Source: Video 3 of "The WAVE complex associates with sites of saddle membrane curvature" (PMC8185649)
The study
The authors use super-resolution microscopy to ask how the WAVE complex, a regulator that promotes actin assembly, is arranged at the plasma membrane of motile cells, and how this relates to cell shape.

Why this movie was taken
It images the WAVE complex and the plasma membrane together when actin filaments are inhibited. The cell is a human neutrophil-like differentiated HL60 (dHL60) cell on fibronectin-coated glass, expressing Hem1-EGFP, a tagged WAVE complex subunit (cyan), and stained with the membrane dye DiD (magenta). It is continually exposed to latrunculin B (500 nM), an inhibitor of actin polymerisation; the methods say PMA was normally added with it to keep Hem1 active. Imaging is TIRF-SIM, which shows only a thin layer next to the coverslip, so membrane that leaves this layer drops out of view. Single panel with both colours merged; one frame every 10 s, 25 frames, clock 00:00 to 04:00 (min:s). Scale bar 5 µm.

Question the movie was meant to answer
When actin filaments are inhibited, where is the WAVE complex relative to the plasma membrane near the coverslip, what shapes does its signal take, and how do both change over time?

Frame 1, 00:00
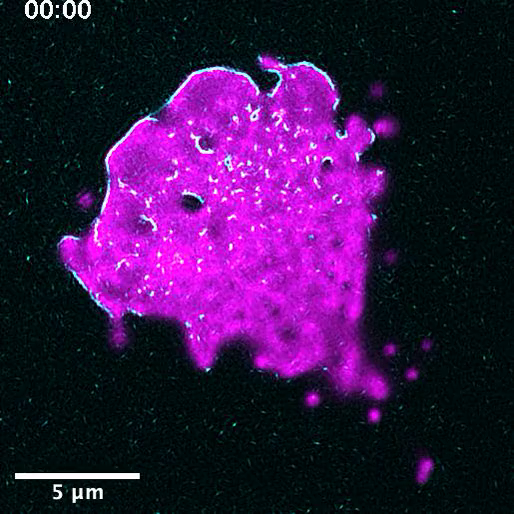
The WAVE complex in this neutrophil-like cell still marks a broad, polarised front. Hem1 lines the lobed margin across the top and left as thin, nearly continuous arcs, while the opposite side carries little Hem1 and tapers into a ragged, probably trailing edge, with membrane fragments beyond it.

In migrating neutrophils, active Rac recruits WAVE to the plasma membrane, where it stimulates Arp2/3 to build the branched actin that pushes lamellipodia forward. That actin also helps strip WAVE off the membrane, so the complex turns over and travels as waves. Latrunculin B sequesters actin monomers, which tests what organisation WAVE keeps when polymerisation is blocked; PMA, if added as usual, would keep it recruited.

Inside the footprint, Hem1 also forms short curved segments, puncta and a few tiny rings, mostly in the front half. Several larger arcs hug gaps in the DiD layer, where ventral membrane has either lifted beyond the TIRF field or opened into a hole through the cell. Hem1 borders only part of these gaps, so it is not simply following all membrane edges. The arcs and the small rings suggest a preference for curved, saddle-like necks, but one frame cannot show whether WAVE seeks or creates that shape. The spread margin was probably built before actin was fully lost. The time of drug addition is not shown, though, and the long unbroken edge lines may already reflect the drug, because an untreated cell from the same study carries shorter edge dashes and few resolved rings.

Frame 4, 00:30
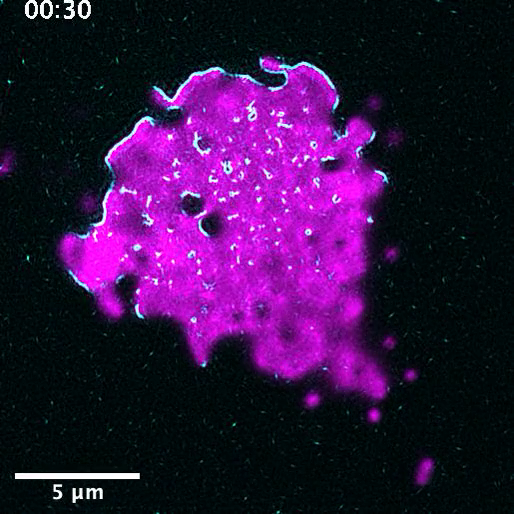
With polymerisation blocked, the front stops behaving as a smooth advancing lamellipod. The margin makes no clear net advance and becomes scalloped, while the ventral membrane opens several new gaps within the first 10 s, probably because the sheet loses actin support while adhesions and tension still hold it unevenly.

WAVE is bound up with this new geometry from the start. Beside the central gap present at 00:00 (the upper gap from here on), a faintly DiD-poor patch becomes a second gap by 00:10. The short Hem1 segment that lay at the patch's edge at 00:00 now lines one side of it and lengthens into a crescent by 00:30, and Hem1 borders the upper gap on two sides. Near the upper-left front, another gap opens by 00:10 with its lower end touching a streak of Hem1 that runs from an older arc; it carries a short segment on its lower rim at 00:20 and refills by 00:30, as a cleft cuts in from the margin beside it. Hem1 was thus at or near both sites from the first view of the gap, and it then extended along the second gap's rim. The order does not show that WAVE waits for a neck to exist, and 10 s sampling could hide faster steps.

Hem1 also lines inward notches, so it is not restricted to the convex leading edge. Several tiny rings, including a paired one, stay in place for 30 s, consistent with slowed actin-dependent removal.

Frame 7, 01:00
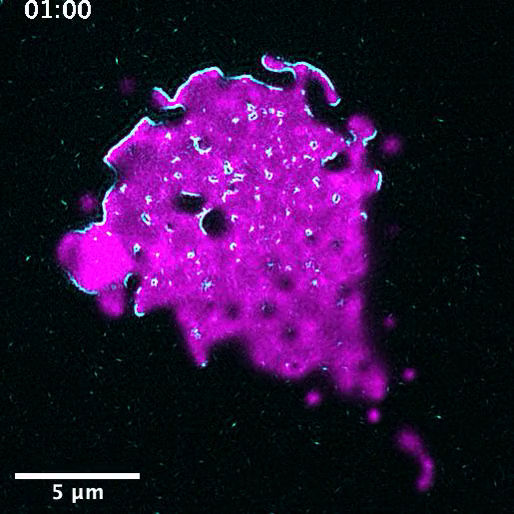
The ventral sheet keeps losing contact, and WAVE responds selectively. Behind the right half of the front, a deep cleft opens by 00:40, leaving a narrow strip of lamella that keeps Hem1 along its outer edge and around its tip. Much of the cleft's inner wall starts bare, but one stretch already carries a short Hem1 segment at 00:40, close to a punctum seen at 00:30, and the segment stays on the wall to 01:00. WAVE may therefore have been there before the edge formed. Yet a similarly large gap near the upper-left front opens and refills within 20 s without an obvious rim of Hem1. It may have been shallow lift-off lacking a sharply curved neck, or too brief for recruitment.

In the interior, Hem1 shifts from scattered dots and segments toward fewer, clearer rings; about 110 separate assemblies at 00:00 have become about 70, and some open or irregular ones become closed ovals. With actin-dependent removal weakened, WAVE probably has time to accumulate around small membrane necks. The paired gaps retain only partial arcs: the upper one sheds its faint lower segment, while the bar on the bridge between them joins the second gap's crescent, so the arrangement remains dynamic.

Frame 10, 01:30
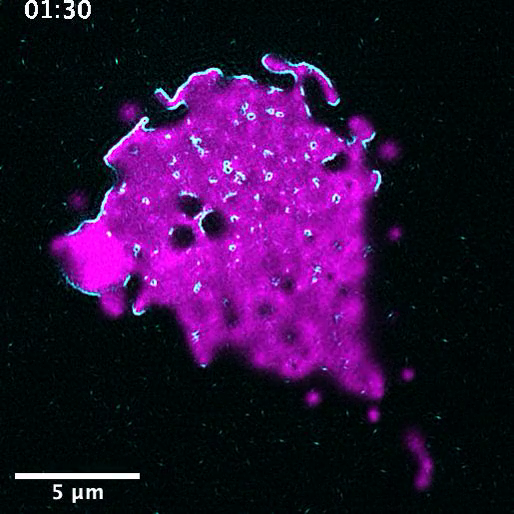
The ventral membrane keeps opening, and WAVE again marks only parts of the new edges. By 01:10 a third gap appears beside the earlier pair, about 0.3 µm from a short Hem1 segment that has bordered a tiny DiD-poor pit since 00:30. The gap widens toward that segment, which lies on its rim by 01:20–01:30 while most of the rim stays bare. The opening may have started near a small neck that WAVE already marked, or the closeness may be chance, because Hem1 assemblies are dense here. A smaller gap on the pair's other side behaves similarly: Hem1 fragments are already there at 01:00, an arc caps the gap at 01:10, and the membrane refills by 01:20, leaving a shorter segment. Here too WAVE did not clearly arrive after the gap.

At the front, the long Hem1 arc left of the cleft breaks between 01:20 and 01:30 as the margin there draws back slightly, so WAVE can still leave or rearrange rapidly. Elsewhere, some interior assemblies become clearer rings, while a figure-eight doublet present since the first half minute persists. The diffuse DiD-poor patches toward the rear remain largely without Hem1 rims, probably because gentle lift-off lacks a tight neck or active recruiting signals are weaker there.

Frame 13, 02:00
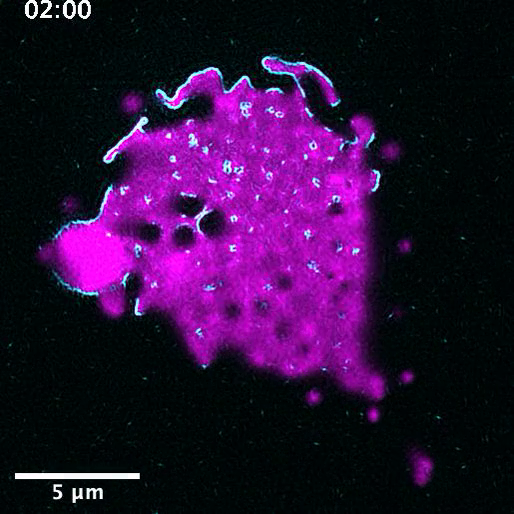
Loss of ventral contact now outpaces WAVE recruitment at several sites, leaving some new edges mostly bare. By 01:40 two gaps open: one near the left front touches an existing Hem1 ring on its lower edge and refills within 10 s, while the other, beside the earlier cluster, persists with its rim almost unmarked. On the third gap, the older segment still lines the left rim at 01:40, then shrinks as a thin new arc forms along the upper rim by 01:50, about 40 s after the gap opened. That new arc favours gradual WAVE accumulation on a lasting curved neck, although Hem1 could also have moved there from the neighbouring segment.

At the left front the margin withdraws between two Hem1-lined stretches by 01:50. It leaves a narrow strip with Hem1 along its outer edge and around its tip, but the freshly exposed wall is mostly bare. Across the top, a new notch becomes lined by Hem1, while the right cleft's inner arc stays broken.

Loss is also reversible: the right-hand gap refills by 02:00 and its Hem1 segment largely disappears. Nearby, a small gap opens beside a ring already present at 01:30, so some WAVE assemblies precede openings, perhaps by chance.

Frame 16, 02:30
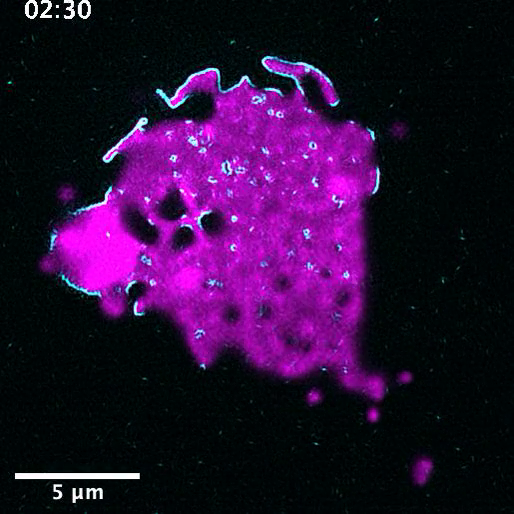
WAVE now redistributes among the interior gaps as the membrane around them moves. The leftmost gap, almost unmarked when it opened at 01:40, has a faint Hem1 spot on its rim at 02:00 and a short segment by 02:10, which stays as the gap lengthens. This is a clear lag, of about 30 s. The upper gap widens while its Hem1 cap breaks up, the second gap shrinks with its arc, and the third gap's arc shifts to its upper right side. Persistence alone therefore does not retain WAVE; local neck shape or active Rac probably matters too.

The left-front cleft cuts deeper by 02:20, bare, and refills within 10 s. At the right shoulder, membrane regains contact in a smooth rounded front with only patchy Hem1, perhaps pressure-driven rather than actin-driven, and the nearby wall of the right cleft loses much of its Hem1. Around the swelling DiD-rich left lobe, the Hem1 outline fragments, leaving some convex edge bare.

Small rings keep remodelling: the figure-eight doublet becomes one elongated oval, and a cluster of joined loops near the top reduces to one ring with a partial neighbour. On the right, the ring beside the small gap opens into fragments along the gap's rim, and these remain after the gap closes by 02:30, so WAVE there does not require a visible opening.

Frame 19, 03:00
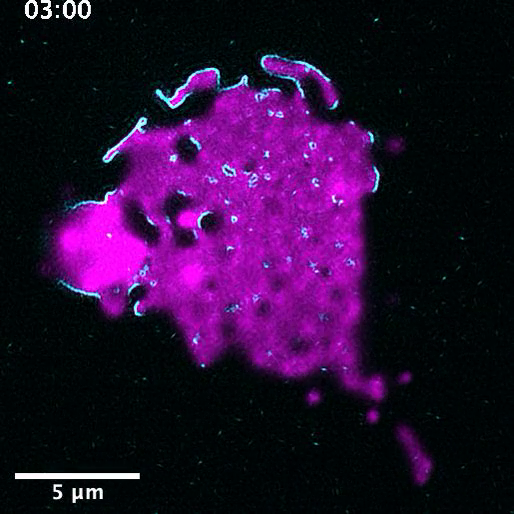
WAVE is again already present where a new gap opens. By 02:40 the ventral membrane behind the left front opens where compact Hem1 assemblies sat at 02:30. The gap carries an arc on one side and keeps it through 03:00. Those assemblies may have marked small necks that widened, though WAVE need not have caused the opening.

In the older cluster, the upper gap regains a short Hem1 arc by 02:50. A DiD-rich bulge, probably pressure-driven, appears on the bridge by 02:40, and the upper and third gaps join around it. Hem1 then lines both flanks of the bulge, with the second gap's strong crescent on one side and a shorter arc on the other. Only the crescent lasts: the shorter arc slips along the third gap's edge and shrinks by 03:00 as the two gaps separate again.

At the left lobe's tip, Hem1 fades as the membrane edge blurs, so this may be lift-off from the TIRF layer rather than WAVE unbinding. The interior oval becomes a clearer closed ring, again showing that WAVE assemblies remodel without polymerisation.

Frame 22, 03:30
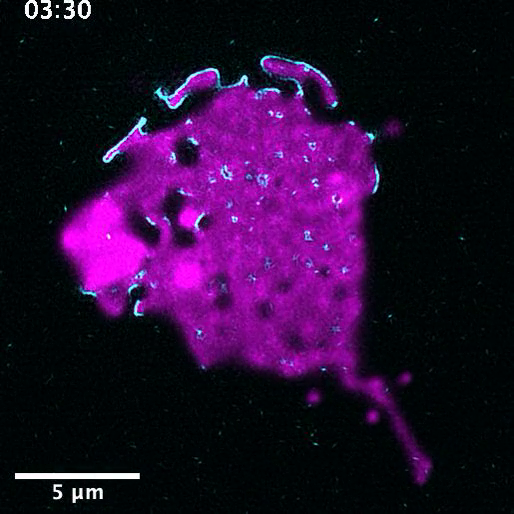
The membrane is regaining contact without WAVE, separating re-spreading from WAVE recruitment. Hem1 on the left lobe's upper margin shortens by 03:20, then vanishes by 03:30 as membrane fills the notch toward the left front with a smooth, nearly bare edge. On the lobe's lower margin, Hem1 shrinks stepwise to a short remnant. Pressure or relaxing tension probably drives the refilling; losing the notch's curvature may release WAVE.

Hem1 persists where narrow strips remain, along the three front lamella remnants. Among the interior gaps, the second one narrows sharply with its crescent and the third loses its arc, while a short arc forms on the membrane bridge beside the leftmost gap. On the right, the fragments left by the former ring curve into a U, while the interior oval turns irregular, so closure is not one-way.

At the rear, a continuous membrane tether comes into view by 03:30 and links the cell to the distal "fragment" noted at 00:00. The fragment was probably attached all along, its link above the TIRF layer, since parts of it had shown intermittently before. The tether carries little Hem1, despite being thin and curved.

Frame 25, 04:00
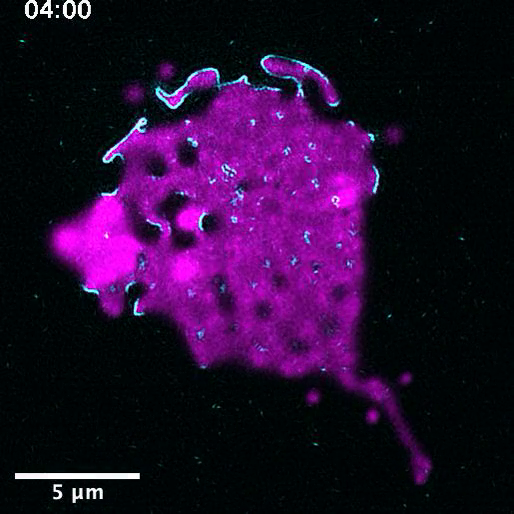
WAVE can return to a re-formed neck within 10 s, much faster than the lag at the leftmost gap, unless the Hem1-bearing edge had simply lifted out of the TIRF layer. The refilled notch beside the left lobe reopens by 03:40, with Hem1 already on its lower shoulder and in fragments along its wall. By 03:50 the wall is mostly bare, while Hem1 stays on the shoulder and hooks under the neighbouring strip. The re-spreading at 03:30 was therefore transient, and WAVE settles at the notch's corners, probably where curvature or retained active Rac favours binding.

A new gap beside the upper-left one is essentially bare at 03:50 and gains only faint Hem1 by 04:00. The second gap widens again with a stronger crescent, and the leftmost gap's segment extends along the membrane bridge. On the right, the U-shaped assembly closes into a ring by 04:00, without a visible gap beside it. The left-front cleft deepens and refills without Hem1. Blurred DiD bodies beyond the front, perhaps blebs, also lack it.

After four minutes of imaging in latrunculin, arcs and rings persist and remodel, so continued polymerisation is probably unnecessary for this organisation; whether WAVE senses curvature directly remains unresolved.

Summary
In migrating neutrophils, active Rac recruits the WAVE complex to the plasma membrane, where it drives Arp2/3 actin assembly. The new actin helps strip WAVE off again. Latrunculin B blocks polymerisation and so should weaken both protrusion and removal.

At 00:00 Hem1 lined a broad, lobed front and formed many small puncta and segments behind it. By 01:00 the margin was notched, ventral gaps had opened, and about 110 interior assemblies had become about 70, some of them clearer rings. From 02:00 three narrow lamella remnants stood along the front, separated by clefts from the cell body and outlined by Hem1; they moved by less than 0.1 µm to 04:00. Interior gaps opened, merged and refilled. Some began almost bare and gained partial Hem1 arcs tens of seconds later (the leftmost, 01:40); others opened where Hem1 already lay (the second gap at 00:10, one at 02:40) or close beside it (the third at 01:10). The left lobe swelled and lost most of its Hem1 by 04:00. The rear stayed largely free of arcs. Lost actin support, uneven adhesion and tension probably drive these membrane changes.

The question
Partly answered. Near the coverslip, Hem1 lies along selected membrane edges: the front margin, the lamella remnants and parts of gap rims. It also forms small rings, some without a visible opening. Its shapes are lines, partial arcs, hooks, puncta and closed rings, most of them roughly 0.2–0.3 µm wide. The edges at 00:00, remnants at 02:00–04:00 and central gap cluster at 00:10–04:00 show this best. Arcs and rings form, break and re-form without protrusive advance, so ongoing polymerisation is probably not required. Many edges stay bare, and order of arrival varies. With roughly one assembly per square micrometre at the start, Hem1 next to a new gap can also be chance. The movie lacks an untreated period, an actin marker and membrane height, so it cannot prove curvature sensing. In a companion movie of another cell, edge dashes become longer arcs and resolved rings multiply within about a minute of latrunculin A, which ties these shapes to the drug. Both signals fade by about a third here, so slow dimming alone does not show unbinding.

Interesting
1. Hem1-lined remnants stay fixed while bare edges retract and refill (02:00–04:00). WAVE may stabilise pinned edges, or simply accumulate where edges stop moving. The association is fairly clear; its cause is not. Test with an adhesion marker, reduced fibronectin and Hem1-deficient cells.

2. Rear DiD-poor patches and the thin tether remain nearly free of Hem1 arcs; bright Hem1 covers roughly ten or more times less of the rear than of the front. A front–rear difference in active Rac may outlast actin assembly, or rear necks may be shallower. Confidence is moderate. Test with a Rac biosensor, global Rac activation and three-dimensional membrane imaging.

3. Hem1 often occupies one side of a gap: the second gap of the central cluster keeps a crescent facing its neighbours from 00:10 to 04:00, on the side where a short Hem1 segment lay before it opened. Narrow bridges may have favourable saddle curvature or trap WAVE, or the first segment may simply have seeded the rest. In related work, WAVE marks bead-induced membrane invaginations far less well than WASP (PMC8719638), so inward curvature alone may not hold it. This is one striking example, so confidence is low to moderate. Test by comparing curvature with Hem1 around many gaps, and by bleaching Hem1 to measure exchange.

